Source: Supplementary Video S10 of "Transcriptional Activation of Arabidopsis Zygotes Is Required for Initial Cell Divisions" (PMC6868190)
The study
The authors stain Arabidopsis thaliana ovules and seeds for marks of active transcription, and culture isolated seeds with or without inhibitors while filming the zygote or early embryo inside, to ask whether new transcription is needed at this stage.

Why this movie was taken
It is one of the inhibitor-treated cultures. A seed from a self-pollinated plant (Col-0 background) is kept in N5T medium (Nitsch medium with 5% trehalose) with 100 µg/mL α-amanitin, which binds RNA polymerase II and blocks transcription, and 0.5% DMSO. Two reporters are driven by the embryo-specific WOX2 promoter: H2B-GFP (green, nuclei) and tdTomato-RCI2b (red, plasma membrane). Single panel; spinning-disc confocal, each frame a maximum projection of 10 planes 1 µm apart, with contrast and brightness adjusted for each channel. The printed clock is hours:minutes after incubation, from 01:00 to 25:00, 25 frames, about 1 h apart. Scale bar 50 µm.

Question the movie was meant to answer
With α-amanitin present, does the labelled zygote or embryo divide during the recording, and if so, when and how many times?

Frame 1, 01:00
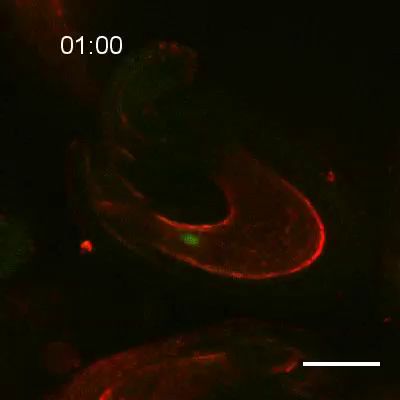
This is a young Arabidopsis seed in which a zygote sits inside the embryo sac, wrapped by maternal integuments and sharing the sac with the developing endosperm. Normally the zygote elongates after fertilisation, places its nucleus toward the apical end, and divides asymmetrically: the small apical daughter founds most of the embryo, while the longer basal daughter builds the suspensor. The experiment asks whether that division needs new mRNA, or whether products already present in the zygote suffice once α-amanitin blocks RNA polymerase II. Since the WOX2 reporters also depend on Pol II, their later brightness will partly report new synthesis, although H2B-GFP already made may persist.

At 1 h the labelled cell appears undivided, because H2B-GFP marks a single compact, oval nucleus, with no paired nuclei or mitotic figure resolved. It lies in the narrower arm of the curved sac, probably the micropylar side, which fits a zygote. A short tdTomato-RCI2b streak at the very tip of that arm, nearly 60 µm from the nucleus, probably marks the zygote's basal end: in a DMSO-only control of the same study, tdTomato-RCI2b at this position becomes the embryo's basal tip. The rest of the cell is not outlined, so its full shape cannot be judged. The strong line around the wide chamber follows the sac boundary rather than the zygote; it may be autofluorescence or reporter signal outside the zygote. How much drug has reached the cell is unknown.

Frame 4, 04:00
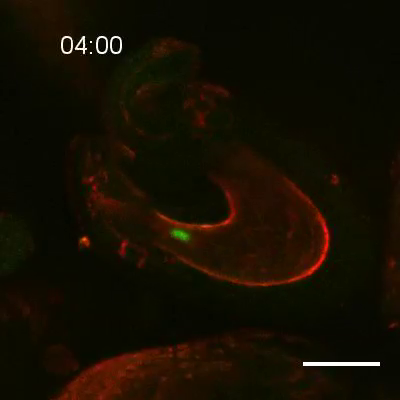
The zygote is still undivided at 4 h: H2B-GFP marks one compact, slightly elongated nucleus, with no separating chromosome sets or second nucleus. That nucleus brightens over the interval, so H2B-GFP is probably still accumulating in it. This does not show that Pol II escapes the drug, because existing mRNA can still be translated, GFP already made can mature, and α-amanitin may enter slowly; a nucleus coming into better focus would also look brighter.

The nucleus also shifts several micrometres toward the narrow, presumably micropylar, arm, mostly in the first two hours. The inner bend of the sac hardly moves, so the nucleus may be migrating within the zygote, but without a cell outline, displacement of the whole cell is equally possible.

The sac's outer boundary bulges outward by a few micrometres, which fits continued turgor-driven seed expansion, though a slight tilt could contribute. New patchy signal in the surrounding maternal tissue is probably autofluorescence, since WOX2 is embryo-specific.

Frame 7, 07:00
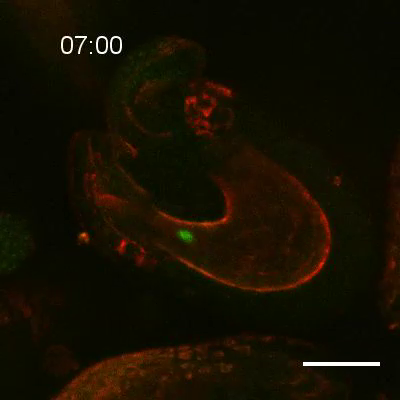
The zygote remains undivided at 7 h: H2B-GFP still marks one nucleus, with no mitotic figure or daughter pair in the hourly views. The nucleus becomes shorter and rounder, which could mean it is relaxing from a stretched shape or rotating relative to the view; the change is too slight to call chromosome condensation. Its signal persists, but stable H2B-GFP would do so even without new transcription.

The nucleus has also moved about 3 µm back toward the wide chamber, the presumed apical direction. This undoes part of its earlier shift, so that shift was not the start of steady micropylar migration. Apical nuclear positioning is possible, but the cell outline is still missing and the surrounding tissue is moving too.

The sac's outer and inner boundaries move apart by several micrometres, which supports real expansion over simple tilt. Probably turgor continues to enlarge the endosperm, so the seed is still physiologically active despite the inhibitor.

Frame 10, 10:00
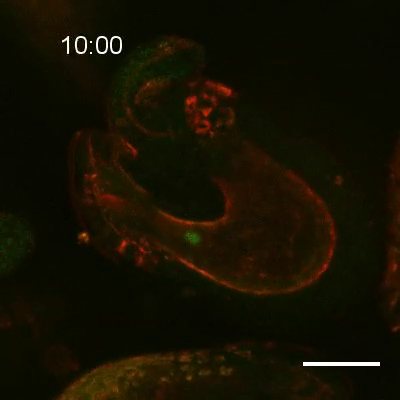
The zygote is still undivided at 10 h, but its nucleus now moves steadily toward the wide chamber, the presumed apical direction, by about 5 µm in three hours. The sac's inner bend stays nearly still, so this is more than whole-seed drift. In normal Arabidopsis zygotes, cell elongation and actin-dependent migration carry the nucleus apically before division. Either could be continuing here using existing proteins, although without a cell outline, passive displacement by the expanding sac remains possible.

H2B-GFP also fades to little more than half its 7 h level and its edge becomes more diffuse, while the nucleus keeps about the same size and elongation, with no condensed or separating chromosomes in the hourly views. In a DMSO-only control of the same study, the zygote's H2B-GFP likewise fades, until it is barely detectable, in the hours before division. The loss therefore need not come from Pol II inhibition or failing viability; reporter turnover, bleaching or movement out of the shallow imaging depth could each contribute.

The sac's outer boundary advances another 3 µm or so, so the seed is probably still expanding under turgor.

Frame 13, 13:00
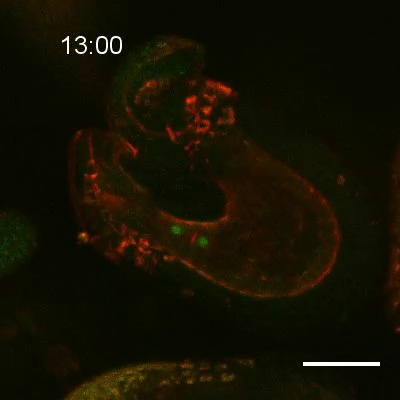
The zygote has divided once, despite the α-amanitin. Between 10 and 11 h its single nucleus is replaced by two H2B-GFP nuclei, with a thin line of tdTomato-RCI2b between them. The line marks the new cross-wall membrane, probably delivered by phragmoplast vesicles during cytokinesis. Mitosis itself fell between hourly views.

The wall lies almost exactly where the zygotic nucleus sat at 10 h, so nuclear position appears to have set the division site, and the earlier movement was probably pre-division positioning. The daughter nuclei move apart from about 12 to 18 µm by 12 h, then barely separate further. The presumed basal nucleus ends about twice as far from the wall as the apical one, suggesting a short apical and longer basal cell, though the outer membranes remain unclear.

The earlier fading therefore did not signal failing viability. Stored mRNAs and proteins may suffice for this division, but incomplete drug action remains possible.

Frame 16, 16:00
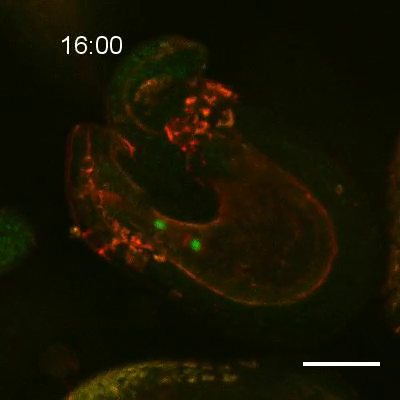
The two-celled embryo does not divide again, but becomes more polarised. The presumed basal nucleus moves from about 12 to 20 µm from the cross-wall, mostly after 14 h, while the apical nucleus stays about 6–7 µm away. The whole seed turns by a few degrees between 14 and 16 h, but a turn or tilt would not lengthen one distance and spare the other along the same axis. The basal cell is probably elongating with its nucleus carried along, or the nucleus is migrating inside it; its missing outline leaves both open. The cross-wall membrane persists but looks more diffuse at 16 h, perhaps because the seed has turned. tdTomato-RCI2b becomes clearer around the apical nucleus, probably the apical cell's surface.

H2B-GFP brightens steadily in both nuclei, so inherited protein alone cannot explain the signal; more reporter is probably being made or is maturing. Translation of existing mRNA, GFP maturation or incomplete Pol II block could explain this, as could nuclei moving closer to focus. In normal embryos WOX2 itself becomes restricted to the apical lineage [PMC13062709], so continued brightening in the basal nucleus may reflect inherited reporter mRNA or lasting promoter activity there.

The sac bulges by several micrometres along its lower side but hardly elsewhere, so part of that change is the turn and only part is growth.

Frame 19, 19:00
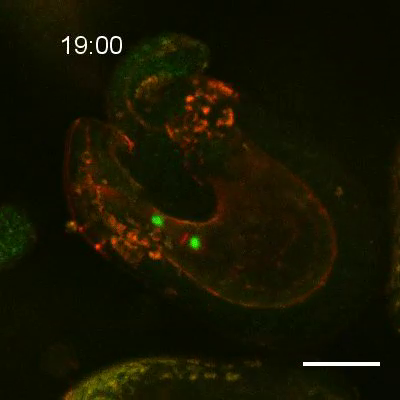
The two-celled embryo is still between divisions at 19 h, about eight hours after the first. Each cell keeps one interphase nucleus, with no condensed or separating chromosomes in the hourly views. This is already longer than in a DMSO-only control of the same study, where the basal cell divided again about five hours after the zygote did. The cycle therefore looks slow, but this interval alone cannot tell a delay from arrest.

H2B-GFP keeps brightening in both nuclei, most clearly after 17 h, while the surrounding tissue shows no matching rise. Reporter is therefore probably still accumulating, perhaps helped by histone loading during S phase. Existing mRNA, incomplete Pol II block or a slight focus change could each contribute, so this is not proof of new transcription.

Polarisation has nearly levelled off: the basal nucleus moves only about 2 µm farther from the cross-wall, and the apical one holds its place. tdTomato-RCI2b again marks the cross-wall as a distinct line, so the earlier blur was not loss of the partition, and it continues to outline the apical cell's far side. The sac's outer boundary barely advances, so expansion is probably slowing.

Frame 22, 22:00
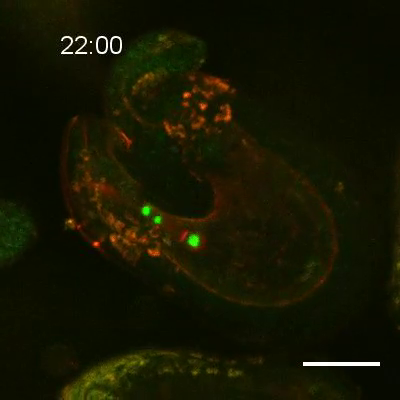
The embryo's presumed basal cell has entered a second division, completing mitosis between 21 and 22 h, about 11 h after the zygote divided. Its H2B-GFP nucleus had enlarged and brightened by 21 h, as expected of a nucleus that has replicated its DNA, and two smaller nuclei about 9 µm apart now flank its former position. They separate roughly along the embryo's long axis, so the new wall should be transverse, as when a normal basal cell starts its suspensor file. No tdTomato-RCI2b partition is resolved between them, so completed cytokinesis is not yet shown.

The apical cell keeps one nucleus, also larger and brighter and with a clearer membrane outline, so it is probably still in interphase, perhaps nearing division. In normal embryos the two lineages likewise need not divide in synchrony.

The 19 h pause was therefore a long cell cycle, not arrest, lasting about twice the five hours or so seen for the basal cell in a DMSO-only control. A second mitosis that comes late, after more than 20 h in α-amanitin, would fit a partial Pol II block; long-lived products running short, or variation between seeds, could also explain it.

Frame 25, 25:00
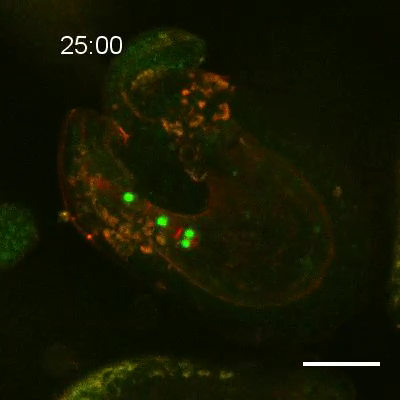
The embryo's apical cell now divides too, completing mitosis between 22 and 23 h, within about an hour of the basal cell. Its H2B-GFP nucleus is replaced by two, only about 7 µm apart and side by side parallel to the first cross-wall. The new wall should therefore be longitudinal, as in a normal apical cell starting the embryo proper, while the basal cell split along the axis. Each lineage thus keeps its characteristic division plane, although no membrane is resolved between the apical daughters.

The basal daughter nuclei expand and separate from 9 to 18 µm by 23 h, then more slowly to 27 µm. One approaches the first cross-wall while the other moves away, so they are probably repositioning within daughter cells. Faint tdTomato-RCI2b between them may be the new partition.

Across the recording, the zygote and both daughters divide once each, giving four nuclei. α-Amanitin did not stop this embryo, but without a measure of Pol II activity, stored products and incomplete inhibition cannot be separated.

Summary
After fertilisation, an Arabidopsis zygote positions its nucleus and divides asymmetrically, separating an apical cell that founds most of the embryo from a basal cell that builds the suspensor. It can draw on stored or newly made gene products; α-amanitin should block the new ones. Here the zygote stayed undivided from 1 to 10 h. Its nucleus shifted back and forth, then moved toward the wide part of the sac, presumably apically, as H2B-GFP faded; a DMSO-only control of the same study shows a similar fade before division. Between 10 and 11 h it divided, and tdTomato-RCI2b marked a cross-wall near the nucleus's last position. The presumed basal nucleus then moved away from the wall, probably as its cell elongated, while H2B-GFP recovered in both nuclei. The basal cell completed mitosis at 21–22 h, roughly along the embryo axis, and the apical cell at 22–23 h, across it. The embryo thus reached four nuclei in a suspensor-like and embryo-proper-like arrangement. The sac also enlarged, faster in the earlier hours, so the seed remained physiologically active.

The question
Yes, it divides. The zygote divides once at 10–11 h, and each daughter divides once, at 21–22 h and 22–23 h: three nuclear divisions in two rounds. The frames at 1 and 7 h show one nucleus, those at 13 and 19 h show two with a membrane between them, and 25 h shows four. The movie answers clearly for number and, to within an hour, for timing. Cytokinesis is clear only for the first division; the later partitions are faint or unresolved. The divisions look delayed rather than blocked: in the DMSO control the zygote had divided by 6 h and its basal cell divided about 5 h later, against about 11 h here, and the study's own video list describes this seed as delayed. The starting age of each zygote is unknown, so the length of the second cycle is the better comparison. Another zygote at the same dose, filmed to 25 h, never divided. Whether division can proceed without new transcription is not answered, because nothing here measures Pol II activity inside the embryo.

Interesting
1. H2B-GFP became much brighter in all embryonic nuclei between 13 and 25 h. The WOX2 promoter may still be active because little drug reaches the embryo, or stored mRNA may be translated. The rise is clear, although the display saturates late; its cause is uncertain. H2B-GFP recovery took about 8 h after the first division here and about 3 h in the DMSO control, which would fit a partial block. H2B-GFP also rose early in the arrested zygote at the same dose, so the rise does not require division. Staining the same seeds for elongating Pol II, or adding a translation inhibitor, would help separate these.

2. The apical and basal cells divided within about an hour or two of each other after an 11–12 h interval, in roughly perpendicular planes. A shared timer and retained polarity could explain this. The timing is firm, but one embryo may be coincidence, and the planes come from projected nuclei. More paired control and treated movies, with faster 3D imaging and a microtubule marker, would test it.

3. Patchy signal accumulated in the maternal tissue near the micropylar and opposite ends, and later appeared in both channels. A similar patch grew on the arrested seed at the same dose and a smaller one on a triptolide-treated seed, but none as strong on the DMSO control. Inhibitor stress or dying cells are therefore more likely than ordinary seed-coat pigment, but with one seed each I am unsure. Reporter-free seeds with and without drug, spectral imaging and a viability dye would distinguish them.

